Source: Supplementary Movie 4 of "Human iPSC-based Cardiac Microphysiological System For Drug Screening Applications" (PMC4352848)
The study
The authors build a microfluidic device in which cardiomyocytes made from human induced pluripotent stem cells are packed into a central cell chamber to form a small 3D tissue. Media channels on either side (30–40 µm wide) are connected to the chamber by 2 µm wide microchannels. They characterise the tissue and use it for drug testing.

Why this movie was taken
It tests optical calcium recording in the device. The cardiomyocytes come from a genetically engineered human iPSC line expressing the calcium sensor GCaMP6 (green, brighter when calcium rises). It is a single-panel fluorescence movie (GFP channel) of the tissue in the device, with the long axis of the chamber running left to right. No drug treatment is mentioned for this movie. The frame interval is not stated for this file and no clock is printed; the drug-test movies in the paper were taken at 10–20 frames per second. Scale bar 100 µm.

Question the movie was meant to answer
Can calcium activity in the tissue be followed by simple light microscopy, and how does the signal behave over time and across the chamber?

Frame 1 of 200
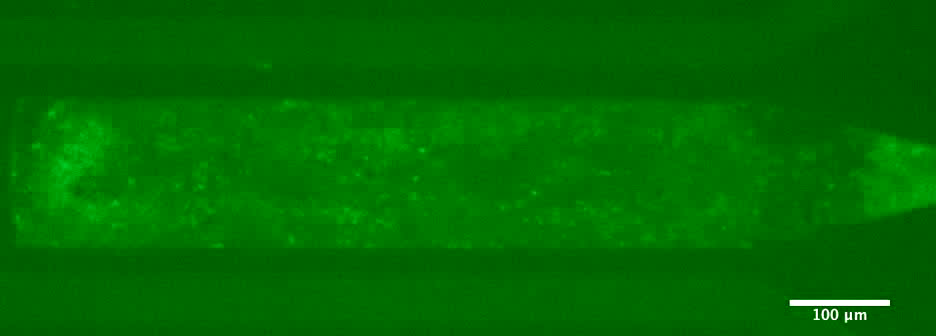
The human iPSC-derived cardiomyocytes fill the central chamber as a slab of tissue roughly 150 µm wide and over 700 µm long, flanked by media channels that supply it through 2 µm microchannels, too narrow for cells to pass easily. In cardiomyocytes generally, an action potential opens L-type calcium channels; the entering calcium triggers further release from the sarcoplasmic reticulum through ryanodine receptors, and the cytosolic rise drives contraction. SERCA and the sodium-calcium exchanger then clear it. Gap junctions pass the depolarisation between cells, so a well-coupled tissue should flash almost as one. GCaMP6 brightens as it binds calcium, and the movie tests whether that cycle can be followed along the chamber without drug.

The tissue is probably between beats: most cells show only low, patchy GCaMP6 signal, barely above the cell-free channels, as expected when calcium is held low in diastole. One frame cannot confirm this without a peak for comparison. Small brighter spots may be cells with more sensor, higher resting calcium or rounded, damaged bodies. The brighter patches at the closed end and in the tapered neck, probably the loading side, could reflect thicker cell packing as easily as higher calcium.

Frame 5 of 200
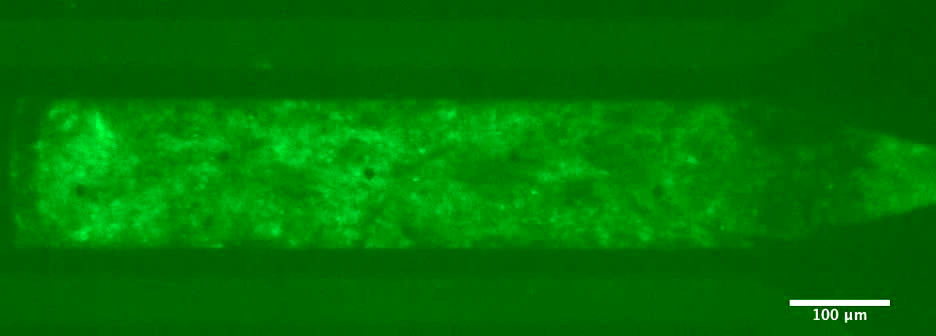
The tissue fires a calcium transient: the cardiomyocytes brighten together along nearly the whole chamber, confirming that the first frame was close to diastole. GCaMP6 signal is already about halfway up at frame 2, climbs by a similar step to near its peak at frame 3, then holds a plateau through frame 5. That fits fast calcium entry and sarcoplasmic reticulum release outpacing removal, although the sensor's own kinetics also round off the peak.

No wavefront is obvious, but at frame 2 the middle has risen slightly further than either end (about 58% against 45–50%), a hint that the middle leads. Conduction in control iPSC-cardiomyocyte monolayers at 9–11 cm/s (PMC7844414) would cross 0.7 mm in under 10 ms, well within a frame at 10–20 frames per second; slower spread would still take only tens of milliseconds.

The response is patchy, probably because cell packing and sensor level vary. A small round dark spot mid-chamber stays unlit because it is very probably a fixed post of the device: the study's cell-loading movie shows a row of such marks at matching places before the cells are packed. The sparse zone before the neck and the neck itself do not brighten visibly, so the neck's early brightness probably reflects packing or baseline signal.

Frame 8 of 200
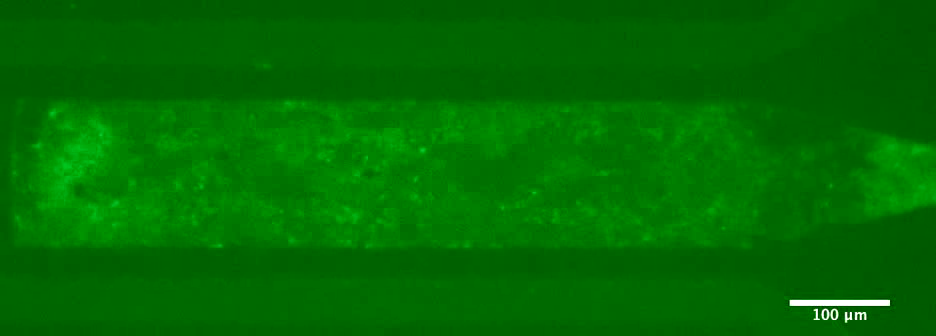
The cardiomyocytes are relaxing: they clear calcium from the cytosol, and GCaMP6 fluorescence falls along the whole chamber. The signal loses about a fifth of its rise in the first frame, a third in the next and another fifth in the last, leaving roughly a quarter still to clear at frame 8. SERCA uptake and sodium-calcium exchange probably drive this, though calcium unbinding from the sensor adds its own delay.

The neck-side half recovers slightly ahead: at frame 6 it keeps about 72% of its own peak rise against 82% in the closed-end half. Because each half is scaled to its own peak, this is not just lower amplitude. Cells there may have a shorter action potential or faster clearance.

The tissue also contracts. At frames 5–6 both ends are drawn about 1 µm toward the middle compared with frame 1, and they begin to slide back by frame 8. That shift is far too small to cause the brightness change, which therefore mainly reports calcium.

Small bright points persist, probably sensor-rich, damaged or autofluorescent bodies. The closed end dims but stays brighter, consistent with thicker packing or higher baseline signal, and the neck again does not change visibly.

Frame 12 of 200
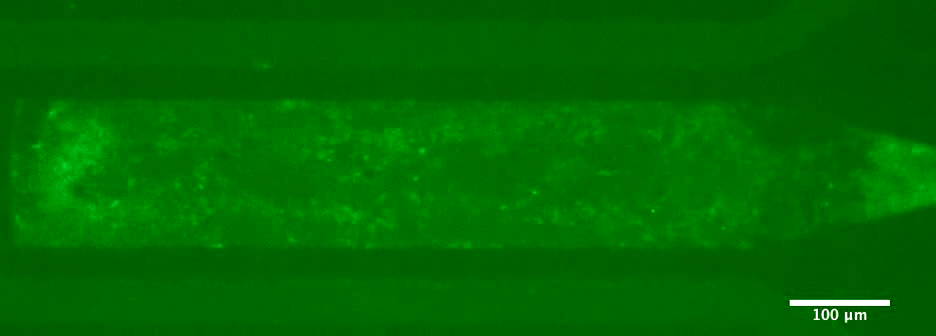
The cardiomyocytes finish clearing calcium and settle into diastole; no new beat starts. GCaMP6 signal across the chamber keeps drifting down, with most of the remaining loss in the first frame or two and little change after that. The full recovery therefore outlasts the two-frame rise, so the transient is asymmetric. The tail probably combines the last calcium uptake and extrusion, which slow as cytosolic calcium falls, with slow unbinding from the sensor: GCaMP6f, one common variant, has an off half-time near 63 ms at 37 °C (PMC5138832), about a frame at 10–20 frames per second. The fluorescence cannot separate them.

The tissue relaxes mechanically over the same frames: its two ends slide back outward to within about 0.3 µm of where they began.

The small dark spot mid-chamber becomes harder to see as its neighbours dim, as expected of a device post outlined only when the surrounding cells are bright. Bright points, the closed end and the neck still stand out in diastole, supporting a steady baseline from sensor level, packing or autofluorescence. No local flash or wave interrupts the rest, so I see no sign of ectopic activity at this resolution.

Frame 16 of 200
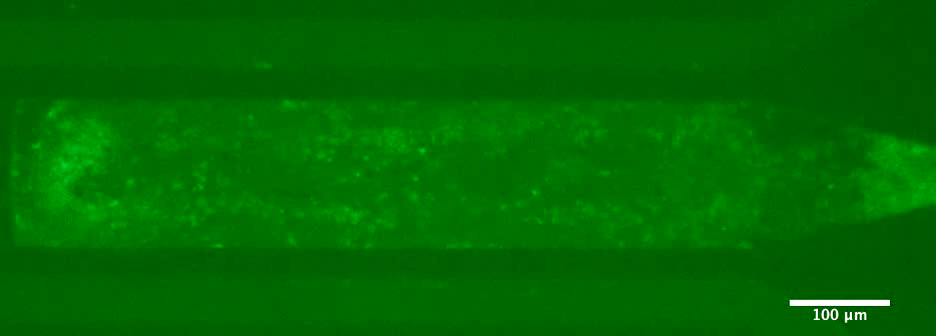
The cardiomyocytes stay at rest in diastole: GCaMP6 signal holds nearly level along the whole chamber, with differences between frames no larger than flicker and compression changes. The decay tail has therefore flattened, so calcium removal now probably balances the small resting leak from the sarcoplasmic reticulum and across the membrane. This level lies below that of frame 1 by about a tenth of the beat's rise, so the movie probably opened at the foot of an upstroke rather than in full rest.

No cell or patch brightens ahead of the others, so no early local release or spreading wave is resolved. iPSC-derived cardiomyocytes generally depolarise slowly between spontaneous beats, through pacemaker current and sodium-calcium exchange, but this sensor does not report voltage and that process would be invisible here.

The last transient began around frame 1–2, so the beat interval exceeds 14 frames. If the movie shares the drug tests' 10–20 frames per second, that is more than about 0.7–1.4 s. The persistent bright points, closed end and neck keep their contrast at rest, further supporting a steady baseline.

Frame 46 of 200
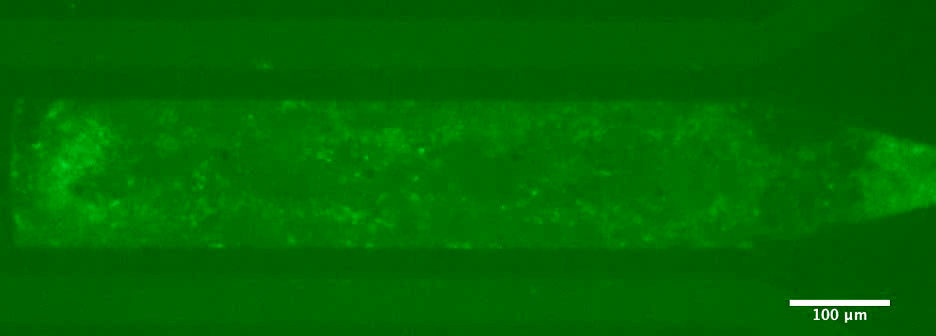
The cardiomyocytes fire two more chamber-wide calcium transients and return to diastole after each. The first starts at frame 17 and is bright throughout by 18; the tissue is back at rest by about 29. The second starts at frame 32, is bright by 33, peaks near 35 and is mostly cleared by 39, with a small tail. The resting GCaMP6 pattern then matches frame 16, so there is no visible sensor bleaching or resting calcium build-up.

The three onsets so far are about 15 frames apart. At the assumed 10–20 frames per second, that is roughly 40–80 beats per minute, a usual range for spontaneously beating iPSC-derived cardiomyocytes.

The whole chamber still rises within two frames, supporting gap-junction coupling. At the first onset frame of both beats the middle is a little further up than either end, so the middle may lead by a fraction of a frame. At frame 37 the neck-side half is further recovered than the closed-end half, about 51% against 61% of its own rise, so it truly recovers earlier rather than only peaking lower. Both ends again move inward by about 0.5–1 µm and return, a small contraction. The neck shows no visible response.

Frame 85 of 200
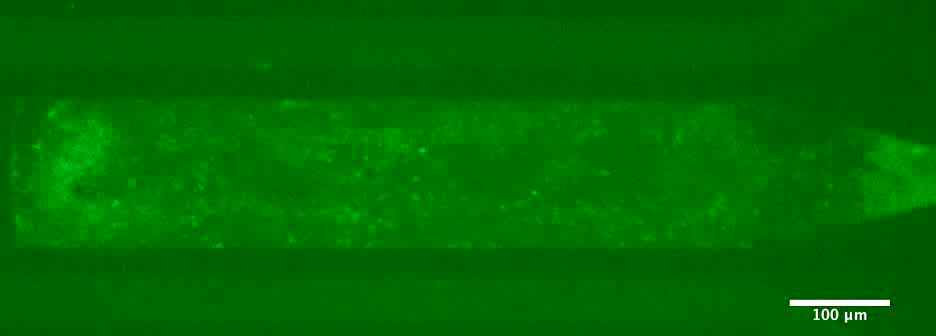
The cardiomyocytes keep firing discrete, chamber-wide calcium transients, three in this stretch. Upstrokes begin near frames 47, 62 and 77–78, and each returns almost to rest before the next. In the last, the tissue is at rest through frame 77, bright from the closed end to the neck side by 79, still high at 81, partly cleared at 83 and nearly at diastolic level by 85. With a beat every 15 frames or so, the rhythm is steady at roughly 40–80 beats per minute at the assumed frame rate, probably set by spontaneous pacemaker activity.

Frames 47 and 62 catch the foot of the upstroke: the middle and most of the closed-end half have already begun to rise, while the neck-side end has hardly changed. That supports an early site nearer the middle, within a fraction of a frame.

The resting pattern resembles frame 46, so there is no obvious bleaching or diastolic calcium build-up. The neck-side half is again dimmer at 81, and at 83 it keeps a smaller share of its own peak (39% against 46%), so it both peaks lower and recovers earlier.

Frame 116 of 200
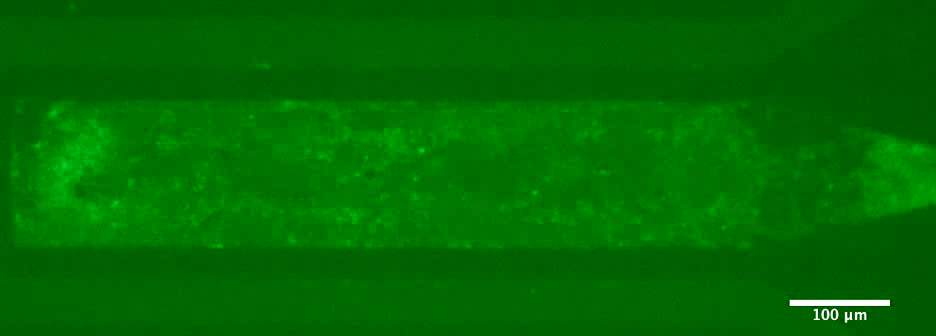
The cardiomyocytes hold a steady rhythm and fire two more chamber-wide calcium transients with the same course as before. The first starts near frame 93, is bright by 94 and fades by 101–103. The second rises from frame 108, is bright from the closed end to the neck side by 109, peaks near 110, is still high at 112 and is mostly cleared by 114. Onsets stay about 15 frames apart. Such regularity suggests a stable pacemaker source. At frames 93 and 108 the middle is slightly ahead of both ends (about 50% against 36–39% of the rise in the first), so that source may lie nearer the middle, though a faster local upstroke there could look the same.

At a similar late-recovery phase, frame 116 closely matches 85, so the tissue shows no obvious bleaching, rundown or calcium build-up. The neck-side half is dimmer than the closed-end half at the peak, yet also falls earlier once each half is scaled to its own peak. The first difference probably reflects thinner packing or less sensor; the second suggests a shorter action potential or faster clearance there. The mid-chamber dark spot stays unlit, and smaller ones appear toward both ends at the peak. All are evenly spaced, about 145 µm apart, which marks them as posts of the device rather than silent cells.

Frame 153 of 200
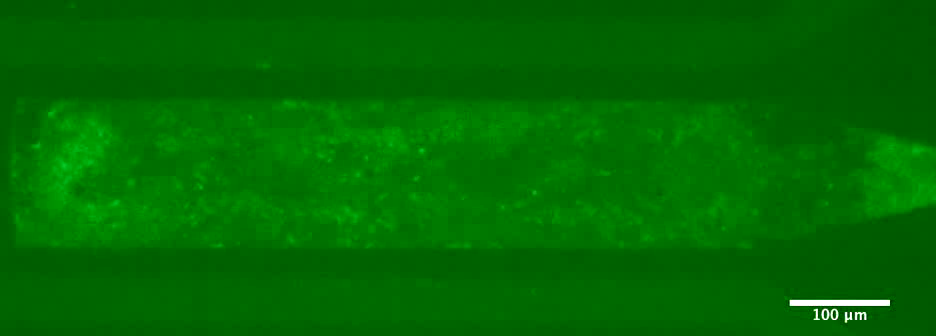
The cardiomyocytes complete two calcium cycles and begin a third, still at the same pace. The first upstroke starts at frame 123. In the second they are near rest at frame 137, just starting at 138, bright from the closed end to the neck side by 140, still high at 142, mostly cleared by 144 and close to diastolic level by 147. Half-rise near 138.6 puts nine intervals of about 15.2 frames after the first beat. Such regularity fits a stable pacemaker driving coupled tissue.

At the same phase, GCaMP6 signal at 147 closely matches 116, with no visible bleaching or resting calcium build-up, so clearance probably balances entry on each beat. At frame 153 the tissue has started its next upstroke: the middle and closed-end half rise by about 5–9% of a full beat, but the neck-side end by only 1–2%. The same uneven foot appears at 123 and 138, where both ends lag the middle, so activation probably reaches the ends a fraction of a frame later.

The neck-side half again peaks dimmer and recovers earlier, and both ends of the tissue again move toward the middle by up to about 1 µm at each beat.

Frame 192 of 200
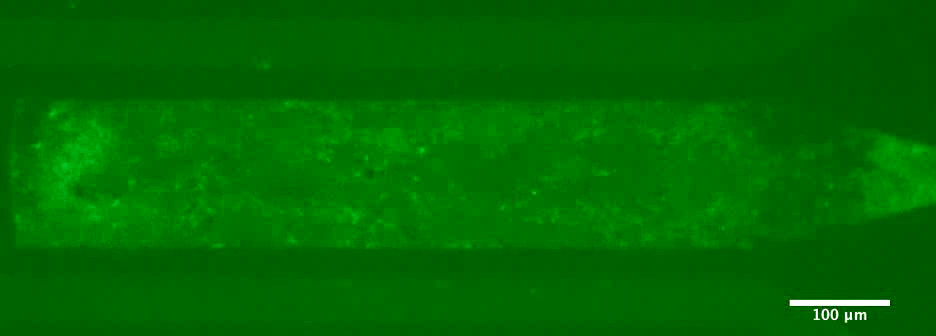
The cardiomyocytes keep the same pace through three more chamber-wide calcium transients, with upstrokes at frames 154, 169 and 184. Before the last they sit in diastole through frames 181–183 with no local early brightening, are bright from the closed end to the neck side by 185, remain near peak at 186, are partly cleared at 188 and mostly cleared by 190. The last onset falls twelve intervals of about 15.2 frames after the first beat, so the pacemaker shows no measurable drift in rate.

At 192 the resting GCaMP6 pattern is close to 153, and the peak is still strong, arguing against marked bleaching, rundown or diastolic calcium loading. Streaks along the chamber's long axis at the peak may reflect elongated, aligned cells, though compression limits this.

The tissue does shorten, but little: at each peak the closed end moves about 0.9–1 µm and the neck-side end about 0.5 µm toward a nearly still middle, roughly 0.2–0.3% of its length, and both slide back in diastole. The chamber walls, posts or attachment probably restrain it. The mid-chamber dark spot is a post, so its stillness says nothing about contraction. The neck-side half again peaks lower and recovers earlier, and the neck shows no visible beat.

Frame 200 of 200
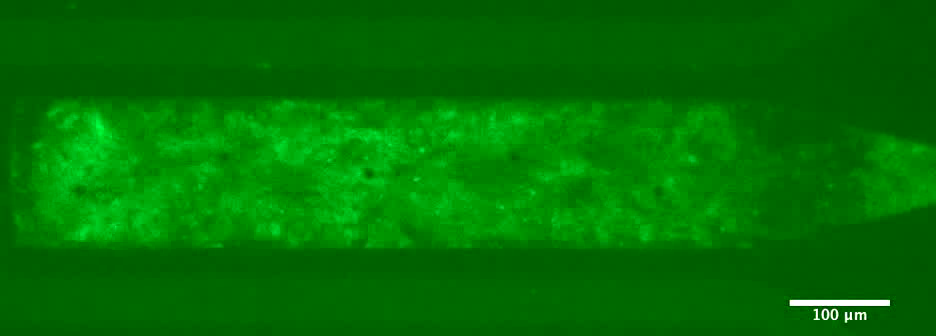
The cardiomyocytes finish diastole and launch another chamber-wide calcium transient as the movie ends. GCaMP6 signal stays flat through frame 198, is partly raised from the closed end to the neck side at 199, and is much brighter at 200. The sensor therefore catches the upstroke midway. At 199 the middle has reached about half its rise while the two ends are nearer a third. No sharp front crosses the tissue, but this favours activation reaching the middle first, by a fraction of a frame, and then both ends.

Half-rise near frame 199 is about 15 frames after the last and keeps the established rhythm, 13 intervals after the first beat. The flat signal just before it lends no support to a slow pre-beat calcium rise, so the slight brightening at 153 was the start of that upstroke.

The strong late signal argues against marked rundown or bleaching. Simple fluorescence microscopy thus follows beat timing and regional amplitude, though not absolute calcium: the closed-end half again brightens more, and the neck shows no visible response.

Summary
Human iPSC-derived cardiomyocytes in the chamber beat spontaneously as one tissue. In these cells, L-type calcium entry and sarcoplasmic reticulum release raise calcium, and SERCA refills the store (PMC3069979); sodium-calcium exchange probably shares the removal. GCaMP6 reports the resulting cytosolic rise and fall. The tissue is at the foot of an upstroke at frame 1, stays high at frames 3–5, is about three-quarters recovered by 8 and is flat by 12–16.

The movie holds 13 complete transients and a fourteenth rising at frames 199–200, spaced 15.2 frames apart with a spread of only about 0.1 frame. At the assumed 10–20 frames per second, that is roughly 40–80 beats per minute. The study's caption for another movie gives 55–80 for unstimulated tissue, which would correspond to about 14–20 frames per second here. The chamber brightens within a frame or two, consistent with gap-junction coupling. Beat amplitude varies by about 2%, and the resting level hardly changes, so the tissue shows no obvious calcium loading, and bleaching is slight at most.

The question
The movie answers this clearly for beat timing and partly for spatial behaviour. Simple fluorescence microscopy separates diastole (frames 16, 46, 152, 198) from systole (frames 3–5, 35, 110, 186), in a regular train without skipped or extra beats. Almost the whole chamber responds, but amplitude varies: the closed-end half brightens more, and the sparse zone and neck show no visible beat.

No sharp front crosses the tissue at this sampling. Still, in all 14 upstrokes the middle leads both ends by about 0.1–0.2 frame, and the neck-side half recovers about 0.3 frame before the closed-end half. The first suggests a pacemaker nearer the middle, or faster local upstroke there; the movie cannot decide. Absolute rate and calcium concentration remain unknown, without a stated frame interval or calibration.

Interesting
First, the neck is bright at rest yet changes by less than 2% of the chamber's amplitude. It could hold uncoupled, damaged or non-muscle cells, or beating cells masked by static fluorescence. I am confident of the missing response, not its cause. Viability dye, troponin and connexin-43 staining, plus local pacing, would separate these.

Second, the same regions brighten most on every beat, but the two halves brighten by similar proportions of their resting signal. That favours thicker packing or more sensor at the closed end over stronger calcium release, though the display is uncalibrated. The earlier recovery on the neck side survives this scaling, so it probably reflects a shorter action potential or faster clearance. Ratiometric calcium dye and voltage imaging at a higher frame rate would test it.

Third, the tissue shortens a little on every beat: both ends move about 0.5–1 µm toward the middle, furthest just after the calcium peak, and slide back in diastole. This is only about 0.2–0.3% of its length, so contraction is close to isometric, probably restrained by walls, posts or attachment. The unlit spots do not bear on this: they are evenly spaced and match fixed marks seen in the chamber before the cells are packed, so they are very probably device posts. Brightfield motion tracking with a contraction inhibitor would test the mechanics, and an HCN blocker the rhythm.

